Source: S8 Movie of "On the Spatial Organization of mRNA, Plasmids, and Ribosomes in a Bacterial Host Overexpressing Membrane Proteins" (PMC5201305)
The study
The authors use the nisin-inducible expression system in the bacterium Lactococcus lactis to overproduce membrane proteins, and follow in single cells where the messenger RNAs are and how the cells fare.

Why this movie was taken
It follows cells making the mRNA of BcaP, the bacterium's own amino acid transporter, for comparison with cells making mRNAs of foreign membrane proteins. In strain LG010 the bcaP mRNA carries 12 MS2 binding sites, which are bound by the coat protein MS2-GFP; both are under nisin control. GFP signal therefore reports tagged mRNA, plus any unbound MS2-GFP. Cells induced with nisin in liquid culture were moved to an agarose pad of growth medium without nisin. Left: apparently the GFP fluorescence, in grey; right: apparently phase contrast of the same field (the panels are not labelled). The printed clock runs from 0 to 128 min over 17 frames, about 8 min apart if evenly spaced. Scale bar 2 µm.

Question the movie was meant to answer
After transfer to medium without inducer, how do the level and distribution of the labelled mRNA and the growth of the cells behave over time?

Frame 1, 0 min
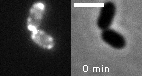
These two *Lactococcus lactis* cells have been induced and are still loaded with MS2-GFP, much of it probably bound to bcaP mRNA. In the nisin system, the membrane sensor NisK detects nisin and activates the regulator NisR, which switches on nisin promoters, here driving both the tagged message and its GFP-coated reporter. Ribosomes translate the message into BcaP, an amino acid transporter that must be inserted into the membrane. Each transcript can gather many coat proteins on its 12 sites and appear as a spot, while unbound MS2-GFP should spread through the cytoplasm.

The signal is far from even: it is strongest at the outer pole of one cell and where the two cells meet, with weaker patches along the edges and at the other cell's far pole. The dimmer middles probably mark the nucleoid, whose DNA tends to exclude large RNA–ribosome assemblies, though DNA is not labelled here. Clusters of MS2-GFP itself could also contribute to the brightest spots.

The cells are phase-dark, smooth and joined at one pole, as expected for sisters that have nearly or just finished dividing, so they look intact. With nisin withdrawn, new transcription should fall, and the test is whether the existing signal persists, fades or is diluted by growth.

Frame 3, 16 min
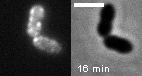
Both cells are growing without inducer, while their largest MS2-GFP accumulations break up or disperse. Each cell lengthens by about 15% and stays smooth and phase-dark, and the upper sister now has a shallow waist at midcell. That is probably the start of the next division, with septal wall synthesis guided by an FtsZ ring, so inducing bcaP has not stopped growth here.

The bright cluster at the outer pole had already shrunk by 8 min, and the one at the junction had become an arc around the upper cell's pole. By 16 min smaller spots remain along the cell edges and at the junction, with one beside the waist. So little growth cannot dilute the clusters this much, and bleaching alone should not even out the pattern. Probably bcaP mRNA is being degraded faster than it is replaced, releasing MS2-GFP into the cytoplasm, although clusters could also simply rearrange.

The sisters began about equally bright inside, apart from the upper cell's saturated clusters, yet by 16 min the upper is about 1.4 times brighter. Both enlarged alike, so dilution does not explain the gap. The lower sister has lost signal, while the upper has gained a little, perhaps as already made MS2-GFP matures or leftover mRNA is still translated.

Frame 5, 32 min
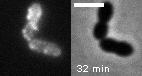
The upper sister is dividing, and its two halves are inheriting unequal shares of MS2-GFP. Its shallow waist has become a deep constriction between two rounded daughters, probably as FtsZ-guided septal synthesis builds the new poles; phase contrast cannot show whether the cytoplasm is already sealed. The lower sister has reached only a gentle midcell waist, so it trails in the cycle, yet both cells have lengthened by about 15%.

By 24 min, while the waist was still broad, MS2-GFP had already gathered in the outer half and near midcell. The outer daughter is now bright throughout, while the inner one keeps signal mainly along its edges and near the septum, around a dim, probably nucleoid-filled centre. Free MS2-GFP should even out across an open cell within seconds, so much of it is probably still held in slow mRNA complexes or protein clusters. This weakens the earlier view that mRNA loss released most of it; rearrangement now looks at least as likely.

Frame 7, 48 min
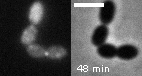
The MS2-GFP pool is becoming more diffuse as both original cells complete or near completion of division, leaving four ovoid cells in a chain. The outer daughter of the upper pair was already smoothly filled at 40 min, while its sibling kept edge spots and a bright polar focus; by 48 min the sibling has filled in too, including its formerly dim centre. Free MS2-GFP can enter nucleoid space that large mRNA–ribosome complexes tend to avoid, so bcaP mRNA decay without replacement probably released it. This restores support for release, which the last note had weakened.

The two siblings are now fairly even inside yet unequal in brightness, so their septum is probably sealed, locking in the uneven inheritance.

The lower cell has lengthened by about a fifth and pinched deeply, about 16 min behind its sister. A new focus sits at its division site, perhaps surviving mRNA complexes or a protein cluster in the nucleoid-free gap.

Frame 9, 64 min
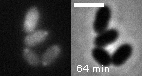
The four daughters are now separate cells, growing individually while each keeps the MS2-GFP share it inherited. Each lengthens by roughly 10–20% without a clear new waist. The lower pair's junction has become a narrow cleft around which the siblings hinge, so their division is probably complete. The upper inner cell has swung its new pole clear of its sibling, which now touches its flank. The chain is folding, probably because elongating cells push against one another while wall hydrolases loosen the links between their poles.

MS2-GFP is mostly diffuse and somewhat dimmer, but the upper outer cell remains brightest and the lower pair dimmest, as expected if closed septa prevent mixing. The summed signal of the four cells falls by only about 3% while their combined area grows by about 16%, so dilution by growth accounts for nearly all of the dimming, and bleaching or degradation for little.

The lower division-site focus was gone by 56 min, when a faint spot already sat near the outer, older pole of the lower left cell. It is still there at 64 min, joined by one at the newer pole of its right sibling. A few mRNA complexes or protein clusters may therefore persist and move, although spots could also leave the focal plane.

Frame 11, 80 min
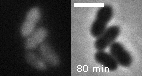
The four cells keep growing while their chain folds into a compact cluster, and MS2-GFP keeps falling. The upper two lengthen by about 15% and the lower two by less than 10%, and the upper outer cell shows a slight midcell waist, perhaps the start of its next division. The lower right cell turns most: it swings through about 60° by 72 min, then a further 25° or so, settling beside its sibling, nearly parallel. Growth pressure and adhesion probably act on a weakened pole link, so the swing is quick compared with elongation.

MS2-GFP dims in all four, consistent with growth dilution without resynthesis, plus some bleaching or degradation, because the summed signal also falls by about 7%; a slight focus change, suggested by paler phase contrast, could contribute. The lower pair remains dimmest. The upper siblings look closer in brightness, which dilution does not explain, because both enlarge equally; they now lie flank to flank, so light from the brighter one probably spills onto the other.

The lower pair's polar spots are gone by 72 min, yet one focus appears near the lower left cell's newer pole at 80 min. It could be residual mRNA or clustered MS2-GFP; without inducer, new transcription is less likely.

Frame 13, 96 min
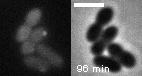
Both upper cells are dividing again, so inducing bcaP has not cost them the ability to cycle. At 88 min each has a distinct midcell constriction, and by 96 min each is a pair of rounded daughters, with the outer pair bending at its junction. This comes roughly 55–65 min after the upper sister's previous constriction. The lower pair still trails: its right cell lengthens by about 15–20% and gains a waist, probably as its own septum starts to grow inward.

Diffuse MS2-GFP falls further and stays brightest in the outer cell's daughters, which share it about evenly, unlike the clustered pool split at 32 min. That fits a now freely mixing reporter diluted by growth.

One bright focus appears in the upper inner cell near its constriction at 88 min, then at the outer end of the same half by 96 min. If it is one particle, it moved about 0.8 µm, so it is not firmly anchored. A fainter focus near the lower left cell's newer pole is still there at 88 min, having lasted at least 8 min, and is barely visible by 96 min. Each may be residual mRNA, an MS2-GFP cluster or a rare new transcript from residual nisin or promoter leak; the movie cannot distinguish these.

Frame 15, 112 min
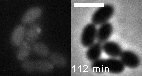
The lower right cell has caught up by dividing, so both founders' lines have now divided a second time after bcaP induction, although the lower left cell has yet to do so. The right cell's waist deepens by 104 min, and by 112 min a pale cleft separates two ovoid daughters that bend apart, probably as wall hydrolases loosen the new poles. The lower left cell lengthens and shows only a hint of a waist. Meanwhile the upper outer daughters, now distinct cells, each elongate by about 15–25% and pivot about their junction, and the upper inner daughters separate.

Diffuse MS2-GFP fades further, still brightest in the outer pair, as expected for dilution without resynthesis, plus some bleaching or degradation.

One focus remains in the same upper inner daughter. It lies on the flank facing the outer pair at 104 min and on the opposite side, dimmer, at 112 min. If it is one particle, it is mobile and has lasted at least 24 min. In *L. lactis* growing about this fast, mRNA half-lives average about 12 min, and some messages are far more stable (PMC3596320). One ordinary transcript could therefore last this long, so the focus's age alone does not decide between surviving mRNA, coat-protected RNA and an MS2-GFP cluster.

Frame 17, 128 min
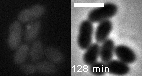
The colony is finishing its second round of division since transfer, and the last line has caught up. The lower left cell pinches deeply, so the two founders have become seven separate cells with an eighth forming, despite prior induction of bcaP. The upper outer daughters lengthen fastest, by roughly a fifth, and the top one gains a slight waist, perhaps its next septum starting.

Between the lower right daughters, the fold comes quickly. The inner one turns only modestly by 120 min, then about a quarter turn by 128 min as its sibling moves in beside it. Growth pressure probably built up against a weakening pole link that then gave way.

Diffuse MS2-GFP is fainter in every cell, consistent with dilution without resynthesis, plus some bleaching or degradation, since the summed signal also falls by about a tenth. The descendants of the two upper siblings now differ by less than 10%, but the upper founder's line remains about 1.5 times brighter than the lower one's, so the early difference between founders is still inherited.

The focus is missing at 120 min, and a faint one lies on the opposite flank of the same cell at 128 min. That gap weakens the case for one long-lived particle, although it may have left the focal plane.

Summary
Nisin switches on both bcaP mRNA, carrying 12 MS2 sites, and MS2-GFP, which binds them; ribosomes make BcaP for insertion into the membrane. At 0 min two *L. lactis* sisters hold bright MS2-GFP at poles, their junction and cell edges, with dimmer, probably nucleoid-filled centres. Without inducer, the largest accumulations break up by 16 min. The upper sister constricts deeply by 32 min while its MS2-GFP is still patchy, so its daughters inherit unequal shares. By 48–64 min the signal fills the cells, centres included, probably because bcaP mRNA decays unreplaced and releases the coat protein. Meanwhile both founders divide, leaving four cells by 64 min that fold on loosened pole links. A second round, visible in the upper cells by 88–96 min and the lower right by 104–112 min, gives seven cells and an eighth forming at 128 min. Diffuse MS2-GFP fades in every line, with only occasional foci.

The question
Partly. Growth is clear: the cells stay smooth and phase-dark, their combined area roughly triples and they pass through nearly two divisions in 128 min (frames at 32, 64, 96 and 128 min), so prior bcaP induction did not arrest them. The label shifts from polar and peripheral clusters (0 min) to diffuse (64 min), then fades (96 and 128 min), as expected if bcaP mRNA is lost and MS2-GFP is diluted. Summed MS2-GFP hardly changes until 32 min, then falls by about a third by 128 min while cell area more than doubles, so dilution causes most of the dimming and real loss the rest. In a companion movie, two PS1Δ9-expressing cells that do not grow lose about 40% of their signal in 96 min, so bleaching or degradation can supply that loss. The mRNA level itself is not settled, because free MS2-GFP also shines and early clusters could be aggregated reporter. Companion movies of PS1Δ9 cells show polar clusters lasting over five hours in the non-growing cells, and two sets that grow more slowly, one of which divides as its clusters disperse at about 70–90 min. These are single chosen examples, and without uninduced cells they cannot show whether bcaP cells grow normally.

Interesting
First, MS2-GFP split unequally at the 32 min division, and the brightness difference persisted for over half an hour before narrowing to under 10% by 128 min. Slow polar complexes may make mRNA, and perhaps BcaP, inheritance uneven. The inequality is fairly certain, its mRNA content is not. Test: FISH against bcaP, plus tagged BcaP, across many divisions.

Second, a focus appeared in one cell at 88 min, seemed to move until 112 min, vanished at 120 min, and a faint one showed at 128 min. It could be an ordinary long-lived mRNA, coat-protected RNA, an MS2-GFP cluster or leaky transcription; whether it is one particle is uncertain. Test: rapid z-stacks, rifampicin, and MS2-GFP without its binding sites.

Third, the founders began about equally bright inside, but the lower one was dimmer from 16 min, divided about 16 min later, and its descendants lagged again and stayed dimmer. Higher reporter load therefore did not mean slower cycling here; starting cell age or other inherited differences could explain the lag. With two founders, confidence is low. Test: relate initial signal, birth size and division time in many lineages.

